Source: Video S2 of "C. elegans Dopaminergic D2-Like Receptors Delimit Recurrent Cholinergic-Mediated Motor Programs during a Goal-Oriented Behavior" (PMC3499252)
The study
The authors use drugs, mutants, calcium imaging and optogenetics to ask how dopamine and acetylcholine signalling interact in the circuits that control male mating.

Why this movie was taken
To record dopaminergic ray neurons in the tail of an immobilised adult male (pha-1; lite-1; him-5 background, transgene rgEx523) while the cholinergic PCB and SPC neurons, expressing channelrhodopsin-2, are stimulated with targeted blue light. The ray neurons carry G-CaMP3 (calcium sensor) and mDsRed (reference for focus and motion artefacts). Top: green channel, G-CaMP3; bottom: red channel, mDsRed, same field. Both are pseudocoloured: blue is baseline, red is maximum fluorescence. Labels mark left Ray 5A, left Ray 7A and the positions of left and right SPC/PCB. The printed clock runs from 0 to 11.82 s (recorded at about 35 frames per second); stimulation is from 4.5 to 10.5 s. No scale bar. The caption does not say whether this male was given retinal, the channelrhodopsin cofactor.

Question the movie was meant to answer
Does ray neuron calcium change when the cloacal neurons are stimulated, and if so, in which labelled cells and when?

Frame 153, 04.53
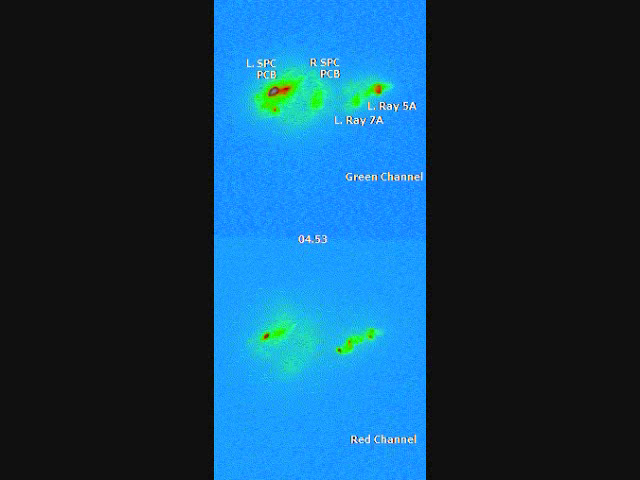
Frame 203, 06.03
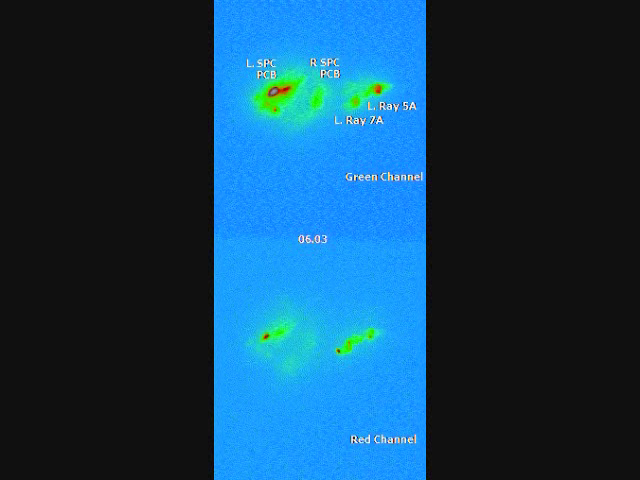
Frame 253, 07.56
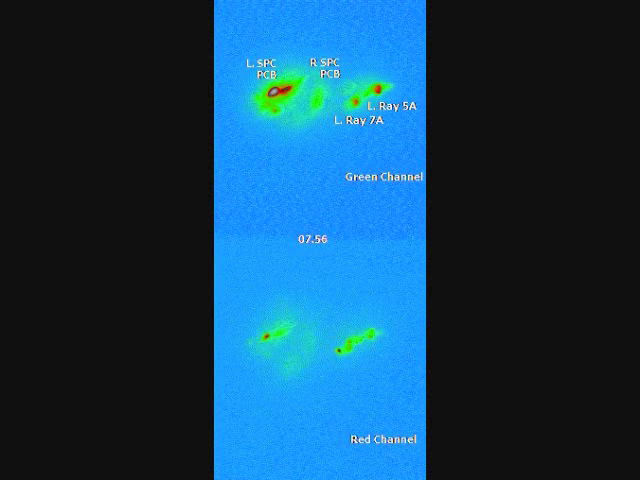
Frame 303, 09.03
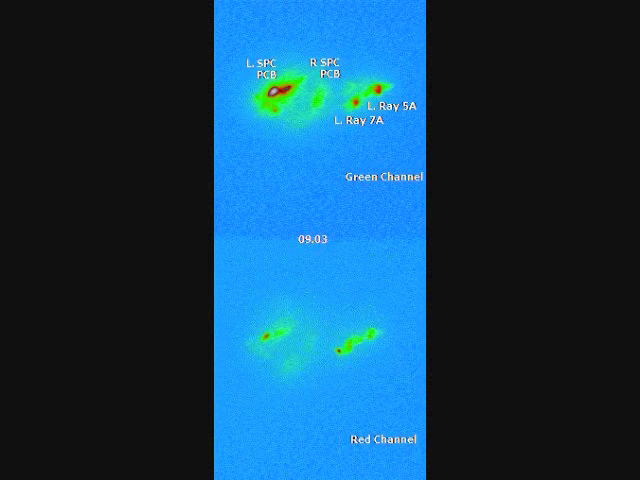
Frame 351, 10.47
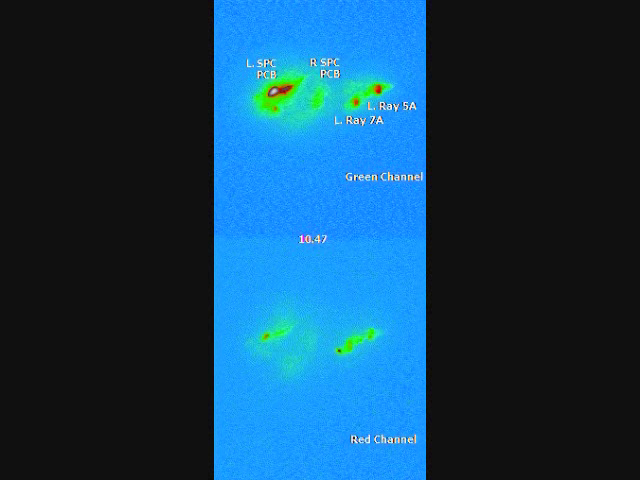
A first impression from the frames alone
The left cloacal core and arm brighten in the green channel while a neighbouring spot and the mDsRed-channel signal fade. Seen: from 4.53 to 10.47 s the top-of-scale core of the left cluster enlarges and merges with its arm, while the smaller spot in the same cluster weakens. The matching mDsRed-channel spot dims steadily. A brightening beam or general bleaching cannot produce opposite trends within one cluster under one beam. Inference: the core may be a driven neuron whose calcium is rising, if G-CaMP3 is expressed there, giving direct evidence that the actuator works. A second possibility is mechanical: SPC drives the protractor muscles, and a small local contraction could bring the core into focus and take the other spot out while the rays stay still. A plain YFP tag would not be expected to brighten, since bleaching and acidification through channelrhodopsin-2 would both dim it.

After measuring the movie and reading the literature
Cloacal cell brightens slowly under stimulating light
While blue light drives nerve cells at the male worm's cloaca, one bright structure on the left slowly brightens in the calcium-sensor channel, although the published transgene recipe puts that sensor only in dopamine neurons; one movie cannot settle whether this is calcium or a dye effect.

The tests that would decide the cause, no-retinal siblings and males carrying only tagged channelrhodopsin, are not in the available material. What follows concerns one structure in one male.

The movie asks whether dopaminergic ray neurons respond when cholinergic SPC and PCB neurons are driven by light. The authors traced only Ray 7A. The first reader saw that the stimulated cluster itself changes, and half of that is right.

On an ordered brightness scale, the left core rises from about 15.0 to 16.7 and its arm from 9.8 to 12.3 over six seconds; raw colours agree. Of 73 illuminated cloacal tiles, six rise by more than one rank, all in core and arm, and twelve fall by more than 0.2. The file is not clipped and shifts are at most 0.15 pixel. Two claims fail. The neighbouring spot dips and recovers. The red fade is not special to the core: 72 of 73 tiles lose red. Two nearby patches rise briefly in the first second and Ray 5A creeps up, so the contrast is not perfectly clean.

A stronger or weaker beam cannot explain a local rise. Defocus is unlikely: red falls in the rings around the core instead of spreading into them, and green rises at all radii. By the recipe, the sensor and mDsRed come from the dat-1 promoter, and cloacal cells carry channelrhodopsin with YFP, which should bleach. Yet the brightening follows extra red signal even among tiles of matched green (r=0.78). I therefore favour unintended sensor in this structure and a calcium rise, at about 48%; that mechanism is inferred, not seen. Against it, cloacal red fades faster than ray mDsRed, there is no baseline, and the apparent match with Ray 7A (r=0.95) vanishes once smooth trends are removed, the core half-rising later. A light-induced dye change (27%), a normal dat-1 cell in the beam (12%) or focus (10%) remain open.

The paper neither reports nor plots this; Fig 4B, apparently the same male, is cropped to exclude the left cluster. The nearest paper, PMC4103683, records SPC calcium in natural mating and says this promoter is silent in socket cells. Channelrhodopsin raising calcium in its own cell is expected, so this is a new case of a known kind, mainly useful as a prompt to check cross-expression in rgEx523. Ray 7A's flat trace while lit before stimulation argues against channelrhodopsin in Ray 7A.

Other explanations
1. Light-induced change in fluorophores or autofluorescence, no calcium (about 27%). For: extra red and green gain share the structure; tile green change and red change correlate at r=-0.69. Against: red also falls where green does not rise (72 of 73 tiles fall, 13 rise >0.5); ray mDsRed is nearly stable; plain YFP bleaching should lower green; G-CaMP3 and mDsRed are separate proteins (SL2). Not excluded.
2. Local focus change or spicule-muscle movement (about 10%). For: the sharp red peak drops. Against: red rings around the core fall rather than gain light, green rises at all radii, shifts <=0.15 px. An axial shift was not directly measured.
3. A normal Pdat-1 cell in the beam, such as a right-side ray neuron or process, or a spicule socket cell (about 12%). For: would explain the double label. Against: the authors label it L SPC/PCB; the same laboratory states Pdat-1 is in ray neurons, not socket cells; timing does not match Ray 7A beyond a shared trend.
4. Scatter from Ray 7A or display scaling (about 3%). Against: the core is brighter, about 80 px away, with flat tissue between.

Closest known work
Nearest: PMC4103683 (opened), same laboratory. Same: calcium rises in SPC and in spicule socket cells. Differs: natural mating and an intended sensor; no recording of a cell while it is light-driven. Left as new: only a light-evoked brightening in the stimulated cluster of a strain not meant to have sensor there, in one male.
PMC3970007 (opened): ChR2::YFP in touch neurons, GCaMP3 in AVA, with no-retinal and GFP controls. Same two-tool design; sensor is downstream.
PMC5295609 (opened): ChR2 in DVB, G-CaMP in the anal depressor of males; downstream again.
PMC3586699 (not opened; opening only): indicators combined with optogenetics.
That ChR2 raises calcium in its own cell is established knowledge. No paper found reports it for these cells; the search was limited to open titles and abstracts.

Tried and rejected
Fading neighbour spot: not supported. Core-specific red fade: not supported, cloaca-wide. Core and Ray 7A sharing a detailed time course: gone after quadratic detrending. Clipping, drift, keyframes: not the cause. Red as bleed-through of total green: rejected. True dF/F not attempted, scale uncalibrated. Video S1 as negative control: too different. Searches on DsRed photoconversion and array recombination: nothing decisive.

